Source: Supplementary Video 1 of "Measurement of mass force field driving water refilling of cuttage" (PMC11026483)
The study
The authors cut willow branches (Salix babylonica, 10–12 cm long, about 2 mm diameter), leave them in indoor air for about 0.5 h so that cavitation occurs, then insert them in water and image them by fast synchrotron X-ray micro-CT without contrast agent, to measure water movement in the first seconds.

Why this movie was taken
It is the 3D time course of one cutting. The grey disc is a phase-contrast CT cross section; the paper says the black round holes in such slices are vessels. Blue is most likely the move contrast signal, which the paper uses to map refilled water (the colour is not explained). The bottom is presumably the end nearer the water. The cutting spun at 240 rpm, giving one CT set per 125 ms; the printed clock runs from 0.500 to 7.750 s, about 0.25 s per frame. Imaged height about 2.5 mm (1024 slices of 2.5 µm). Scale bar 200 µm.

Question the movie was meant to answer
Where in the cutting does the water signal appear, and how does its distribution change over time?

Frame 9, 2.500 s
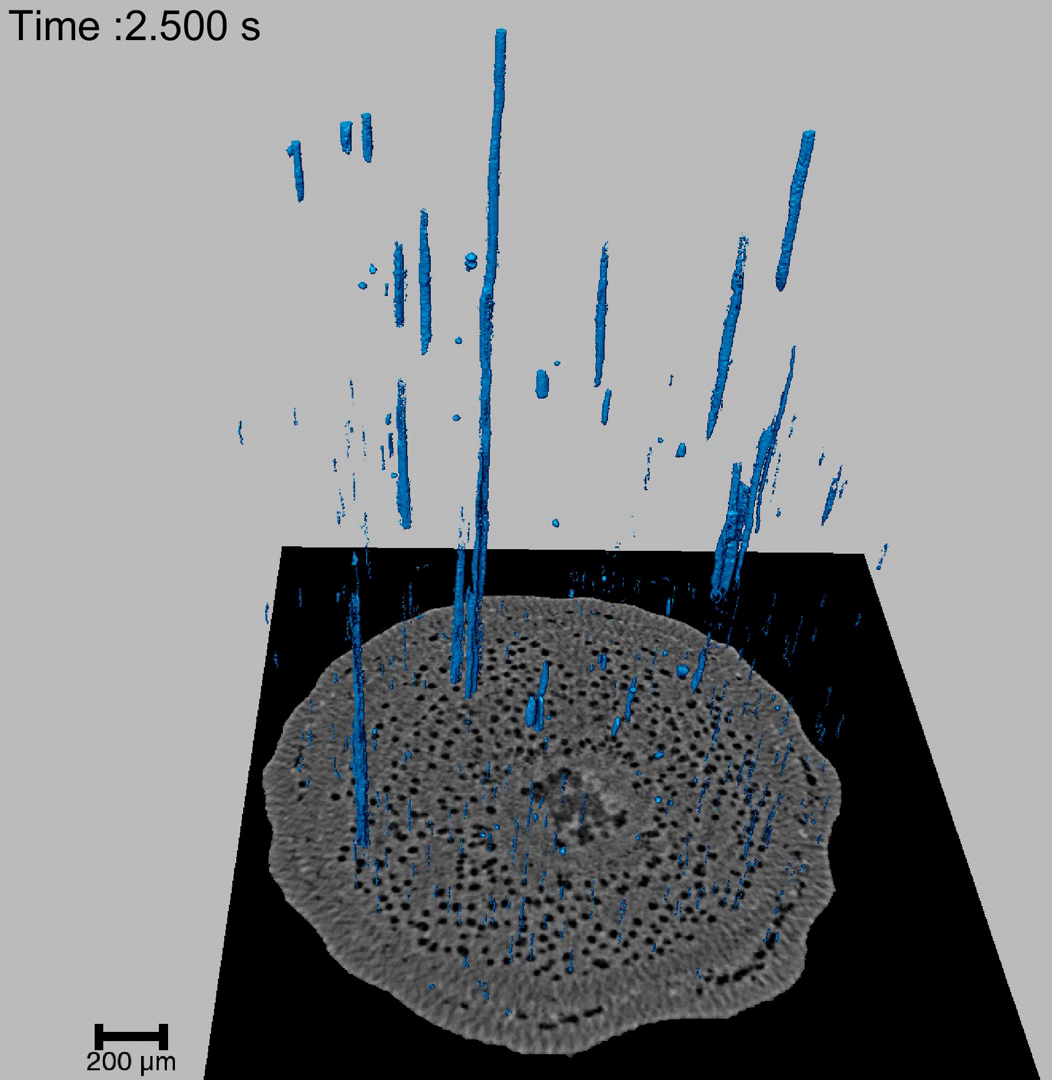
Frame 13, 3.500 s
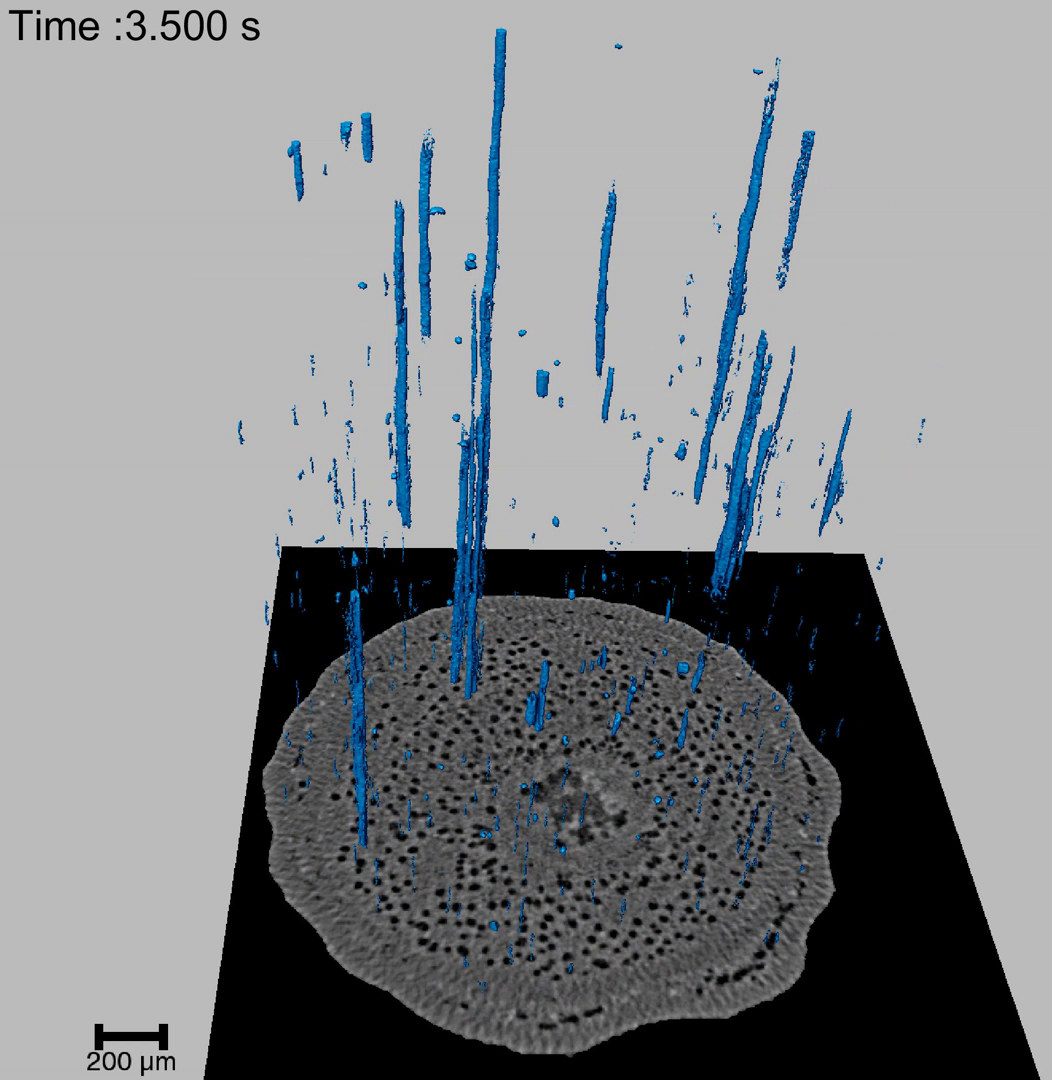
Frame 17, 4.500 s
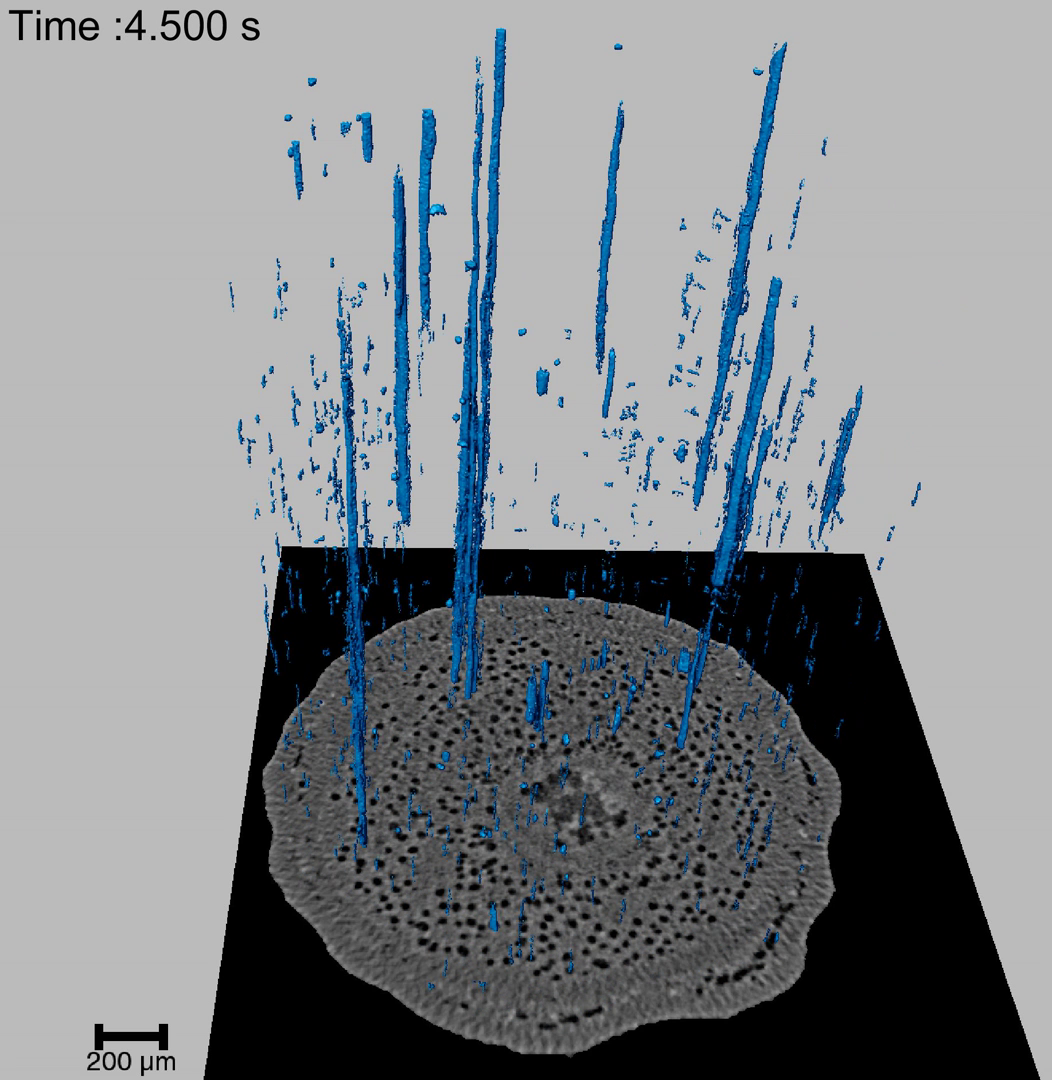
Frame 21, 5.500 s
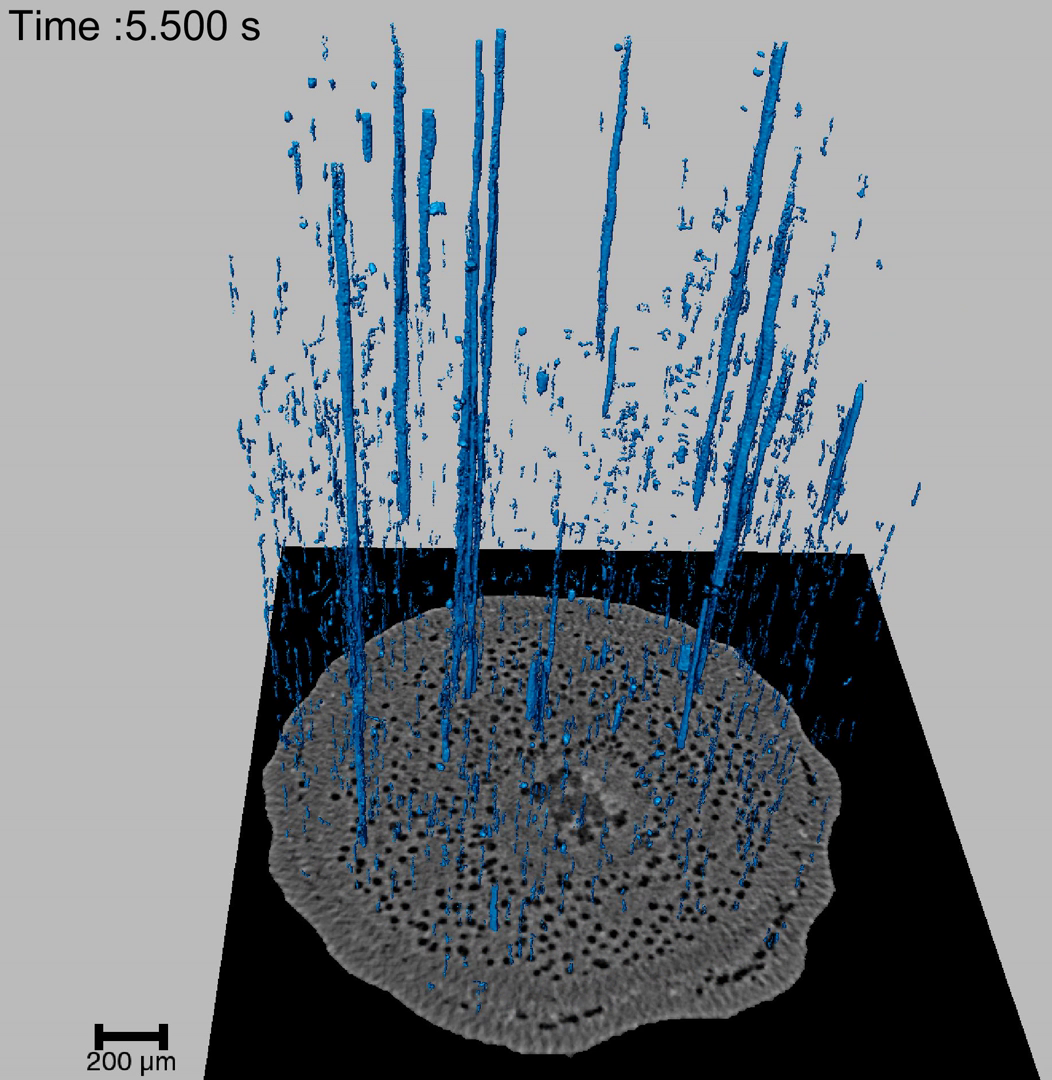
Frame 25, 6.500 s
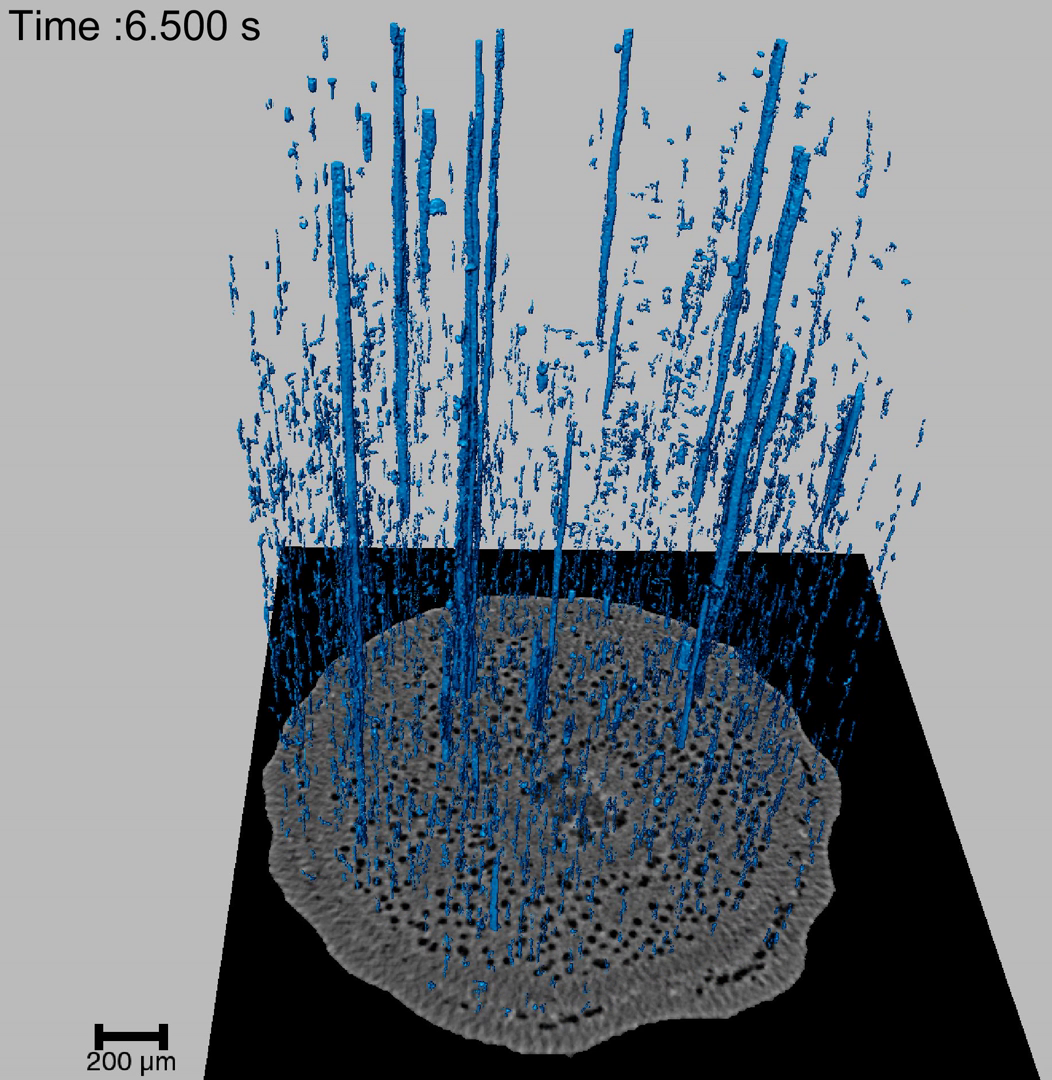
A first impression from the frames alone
One column loses its tail while the segment below lengthens alongside it. Frames: the mid-stem column's lower end moves gradually upward while its tip climbs. The small segment beneath keeps a nearly fixed lower end, its tip reaches the column's lower end at about frame 11, and it then keeps rising beside the shrinking tail. The notes mention the tail loss but not the matching growth of the neighbour. Inference: this could be a travelling slug exchanging water with an overlapping vessel through pits where the two run side by side. Established: vessel ends overlap and connect sideways through pits. Alternative: unrelated vessels seen in projection, with the tail's signal fading.

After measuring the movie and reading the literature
Fading signal looks like water changing vessels
In a partly dried willow cutting placed in water, one water column seems to lose its bottom end as a shorter one rises beside it, but this is more likely the earliest-filled part fading from a motion-based signal and its display than water passing to the neighbour.

Three tests that would settle this could not be run: raw density in the vanished tail, wall contact in 3D, and the processing window behind each frame. The mechanism below is therefore inferred.

What is seen is one pair of objects. A column's lower end climbs from row 388 to 322 between frames 8 and 28 while the segment below it rises alongside, passing the column's end at frame 11. The reader saw this correctly and suggested that water moves from one vessel to the other.

Exchange predicts matched loss and gain. Over 20 intervals there is none (r = -0.24, p = 0.26). The segment rises steadily from the first frame, while the tail retreats in jumps; between frames 13 and 20 it loses 4 px against the segment's 36. The segment, the supposed receiver, also loses its lowest rows.

Blue is not water density. It is a low-frequency Fourier amplitude of grey-level change. If each frame analyses the record so far, which the paper does not state, a vessel that fills once and stays full should brighten and later fade, earliest parts first (synthetic step). In 6 of 6 solid objects with both early- and late-lit pixels, more of the early ones are gone by frame 26; in this column, 96% against 2%. With equal 3-s follow-up, 45% of pixels lit at 0.75 s fade, 21% at 1.0 s and at most 2% of those lit later. A far-right column breaks into speckle along its whole length, with no moving end.

The display shifts too. A third of the tail loss falls in the step to frame 27, as blue drops across the scene. At frame 29 blue jumps, 82% of the recently lost pixels return across the scene, and part of the tail with them. Departed water would not be expected to return this way.

The fit is imperfect. Only 4 of 8 objects lose more than 90% of their early pixels, two keep most of them, and a few objects lit later also fade. The fade time is not universal, and an emptying front could also vanish in order. I put fading plus display at about 80%, real emptying unrelated to the neighbour at 12%, and exchange with the neighbour at 5%.

The paper's Fig. 1d shows what appears to be this pair, with the tail also missing, and the authors propose relay delivery through tissue; supplementary Figs S3 and S4 could not be displayed. In maize, neighbouring vessels do refill by turns, and a column has been seen to shrink while another grew in the same vessel. What remains is a caution, not new biology: in this movie, vanishing blue need not mean departing water.

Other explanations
(a) Water passes from this column to an overlapping vessel through pits: about 5%. For: overlap in projection; sideways supply is known in other plants. Against: no matched loss and gain (20 intervals), segment growth steady from frame 1, segment loses its own tail, signal returns at f29. Not excluded: 3D contact and density untested.
(b) The tail really empties (travelling slug, or water drawn elsewhere), unrelated to this neighbour: about 12%. For: end retreats in order; in maize a water column has been seen to shrink and vanish while another grew in the same vessel (PMC4921478). Against: same early-first loss in 6 of 6 objects, whole-length fading of the far-right column, return of signal at f29.
(c) Display threshold alone: about 2%. It covers 22 of 66 px and the regrowth, not f6-f26.
(d) Tail hidden behind the segment: about 1%. Grey background is visible where the tail was.

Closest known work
PMC4921478 (Hwang, Ryu and Lee 2016; opened), nearest: in maize leaf bundles, water columns appear in a neighbouring vessel when the first stops, refill by turns ('ping-pong'), and in one case one column shrinks and vanishes while another grows in the same vessel. Same: interdependent columns and radial supply. Differs: maize, direct X-ray images, stops and restarts; here growth is steady and no interdependence was measured.
PMC11026483 (source; opened): apparently the same pair in Fig. 1d and a relay-through-tissue model; no tail loss or exchange described. It cites its ref. 48 (Xu et al.) for relay refilling in willow cuttings; not found in PMC, so not opened.
PMC6904565 (opened): lateral pit-field and relay connections in grapevine; anatomy and flow, not refilling.
PMC6331423 (opening of abstract only): stop-and-acceleration at perforation plates.
Left as new: no biology; only the caution that vanishing blue in this movie need not mean departing water.

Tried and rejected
Matched loss and gain: not found. Occlusion: not seen. A universal off/on ratio: not supported across objects, so the claim was narrowed to 'earliest-lit parts fade most'. First whole-image test was confounded by edges and unequal follow-up; repeated on interior pixels with fixed follow-up and by object. Recovering depth from the movie and Fig. 1d: not attempted, as the viewpoints look almost the same and the figure is coarse. Fig. 1b-c vessels could not be tied to the pair.

